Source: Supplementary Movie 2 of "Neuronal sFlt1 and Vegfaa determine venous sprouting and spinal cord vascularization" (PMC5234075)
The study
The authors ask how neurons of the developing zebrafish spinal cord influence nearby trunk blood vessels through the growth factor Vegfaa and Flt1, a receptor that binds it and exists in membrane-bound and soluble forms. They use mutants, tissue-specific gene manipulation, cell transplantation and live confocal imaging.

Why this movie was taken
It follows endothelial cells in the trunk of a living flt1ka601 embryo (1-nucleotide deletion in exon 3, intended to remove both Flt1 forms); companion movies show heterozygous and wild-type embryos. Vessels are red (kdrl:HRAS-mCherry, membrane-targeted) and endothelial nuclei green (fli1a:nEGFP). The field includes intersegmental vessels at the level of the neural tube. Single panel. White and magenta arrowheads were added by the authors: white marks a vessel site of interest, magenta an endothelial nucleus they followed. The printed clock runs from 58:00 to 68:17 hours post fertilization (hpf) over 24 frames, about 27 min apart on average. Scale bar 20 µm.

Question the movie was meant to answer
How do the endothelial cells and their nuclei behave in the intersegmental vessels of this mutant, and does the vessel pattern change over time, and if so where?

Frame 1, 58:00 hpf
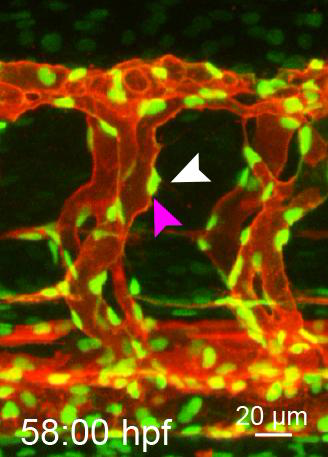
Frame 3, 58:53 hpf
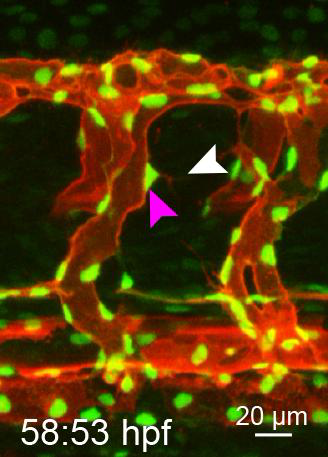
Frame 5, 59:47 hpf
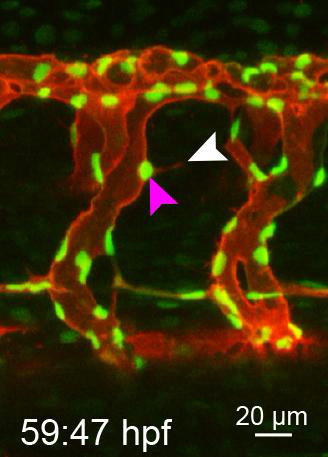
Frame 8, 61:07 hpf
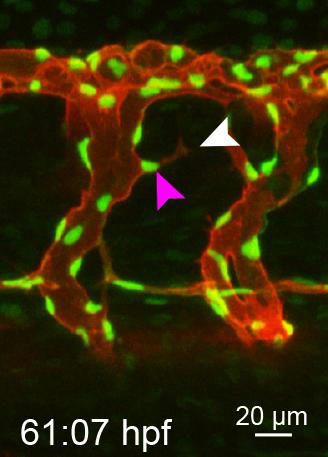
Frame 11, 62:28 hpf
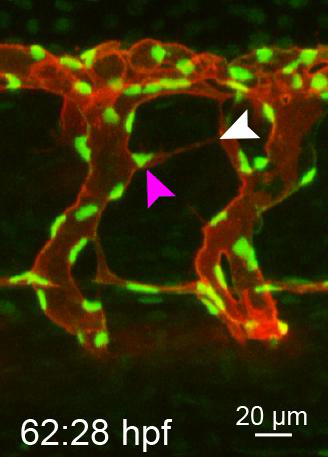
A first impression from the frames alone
The sprouting wall cell divides without retracting its process, and the daughters part: one leads, one moves dorsally along the wall. Frames show the nucleus round at 59:47, nuclear EGFP spread along the wall and into the process at 60:14, and two nuclei at 60:41. The process persists throughout. The daughters separate along the vessel axis, across the sprout axis, and the dorsal one keeps moving toward the DLAV. Tip-cell division with persistent filopodia is known in primary ISV sprouts. Here it occurs in a cell of an already established vessel. Inference: division may supply a leader while keeping the parent wall covered, with unequal inheritance of the process biasing daughter fate.

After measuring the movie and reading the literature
A branching vessel cell divides without losing its arm
In one flt1-mutant zebrafish, one cell in the wall of an already open trunk vessel divided while its outgrowing arm stayed visible in every frame; one daughter went into the new branch and the other moved up the old vessel wall, much as is already known for leading cells in first-wave vessel sprouts.

What could not be tested comes first: nothing here measures signalling, blocks division, or samples faster than 27 minutes, and the mutant evidence is one cell in one embryo. Within that, the observation holds and the proposed function does not.

The followed cell sits as a single nucleus in the wall of an intersegmental vessel and has a thin process by frames 3-4. It rounds in frame 5, and in frame 6 its nuclear EGFP floods the cell, as expected when a nuclear-targeted reporter is released at mitosis (established knowledge). Green/red on its wall jumps from 0.30 to 0.44 and decays, while the neighbouring vessel is steady. By frame 7 two nuclei stand 14.5 µm apart, with summed green like the mother's.

The process stays: about 23, 22, 21-23 and 25 µm in frames 5-8. The flood also fills it, green/red rising from 0.21 to 0.32-0.38 and returning to 0.20 by frame 9, so it belongs to the dividing cell. Against this, a first measurement gave a dip to 19 µm in frame 6, and quick collapse and regrowth between frames remains possible. The lower daughter enters the branch; the upper moves 15 µm dorsally in about 2.2 h. An unrelated wall nucleus moves as fast, so this movement is not special to a daughter.

Other embryos narrow the claim. One heterozygote wall cell divides with its filopodium still present but makes no branch; the marked heterozygote sprout shows no division and retracts; a wild-type wall cell divides with no process. Division is thus neither peculiar to sprouting nor needed to start it. A role in covering the parent wall lacks support, because sprouting precedes division and neighbours move in. Daughter position explains the outcome as well as unequal inheritance does.

The paper prints this cell in Fig. 3g-j: panel h outlines the mitotic nucleus as an ordinary one, panel i leaves the sister unmarked, and panel times disagree with the movie clock. Its text, as searched, does not mention the division; it does report more endothelial nuclei at 4 dpf, called consistent with proliferation in the review file. Figs 2 and 4 and Supplementary Fig. 4 do not show it.

The behaviour is known in primary sprouts: front filopodia continue through mitosis (PMC4610218), and protrusive cells keep their processes and yield unequal daughters (PMC7619237). What remains is one late, ectopic instance, and a caution that the nucleus tracked in Fig. 3g-j is not a single interphase nucleus throughout.

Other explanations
1) No division, a second nucleus slides in from behind: 0.02; against it rounding, the local green/red pulse and conserved summed green.
2) Process collapses and regrows between frames: 0.12; not excluded at 27 min. Against it, it is 22 µm or more in the frame with released EGFP; for it, the first pass gave 19 µm there.
3) Process belongs to a neighbouring wall cell: 0.04; against it, green in the process rises with mitosis, 0.207 to 0.324-0.379, and falls back to 0.198.
4) Fate follows position alone (the daughter at the process base leads, the other joins a general dorsal movement): 0.55 as a sufficient account; an unrelated wall nucleus moves at equal speed, and daughters are near equal (areas 1.1-1.3 to 1).
5) Coincidental division in a proliferative mutant: 0.5; more endothelial nuclei in mutants, and a wild-type wall cell also divides. 4 and 5 are compatible with each other and with the main reading of a division.

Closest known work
PMC7619237, Lovegrove et al. 2025 (opened, passages), nearest: protrusive tip cells leaving a parental vessel keep processes and active filopodia in mitosis and yield daughters of unequal size and Vegfr signalling that lead or follow. It is the general form of the reader's inference. Differs: 15-32 hpf primary ISV sprouting, no flt1 mutant found in keyword search.
PMC4610218 (opened, passages): dividing tip cells of primary segmental arteries (n=15) round up, yet filopodial dynamics at the front are 'not markedly changed'. Differs: not a cell of an established vessel.
PMC7904002 (opened, passages): divisions in venous secondary sprouts with the same reporters; process retention not described in passages read.
PMC5123865 (opened, passages): excess venous sprouting without sflt1; about 30% more dorsal endothelial cells after radial glia ablation; no such division in passages read.
Costa et al. 2016 (Nat Cell Biol): only seen cited in PMC7619237.
Left as new: one instance in a late (about 60 hpf) ectopic sprout from a lumenised ISV.

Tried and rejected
First automated process length leaked into neighbouring vessels or the arrow in most frames; redone in a window. Cytoplasmic green/red as a mitosis detector in the other movies: rises at division (0.268 to 0.318 heterozygote; 0.326 to 0.377 wild type) but does not return in the heterozygote and drifts, so those two divisions rest on images. Daughter size asymmetry: too small and too saturated. Division census of the right-hand mutant vessel: overlapping nuclei in projection, not countable. Wall-covering function: no support. Link of division to branch success: one dividing mutant sprout succeeded, one undividing heterozygote sprout retracted, and one dividing heterozygote filopodial cell made no branch; no link can be claimed.

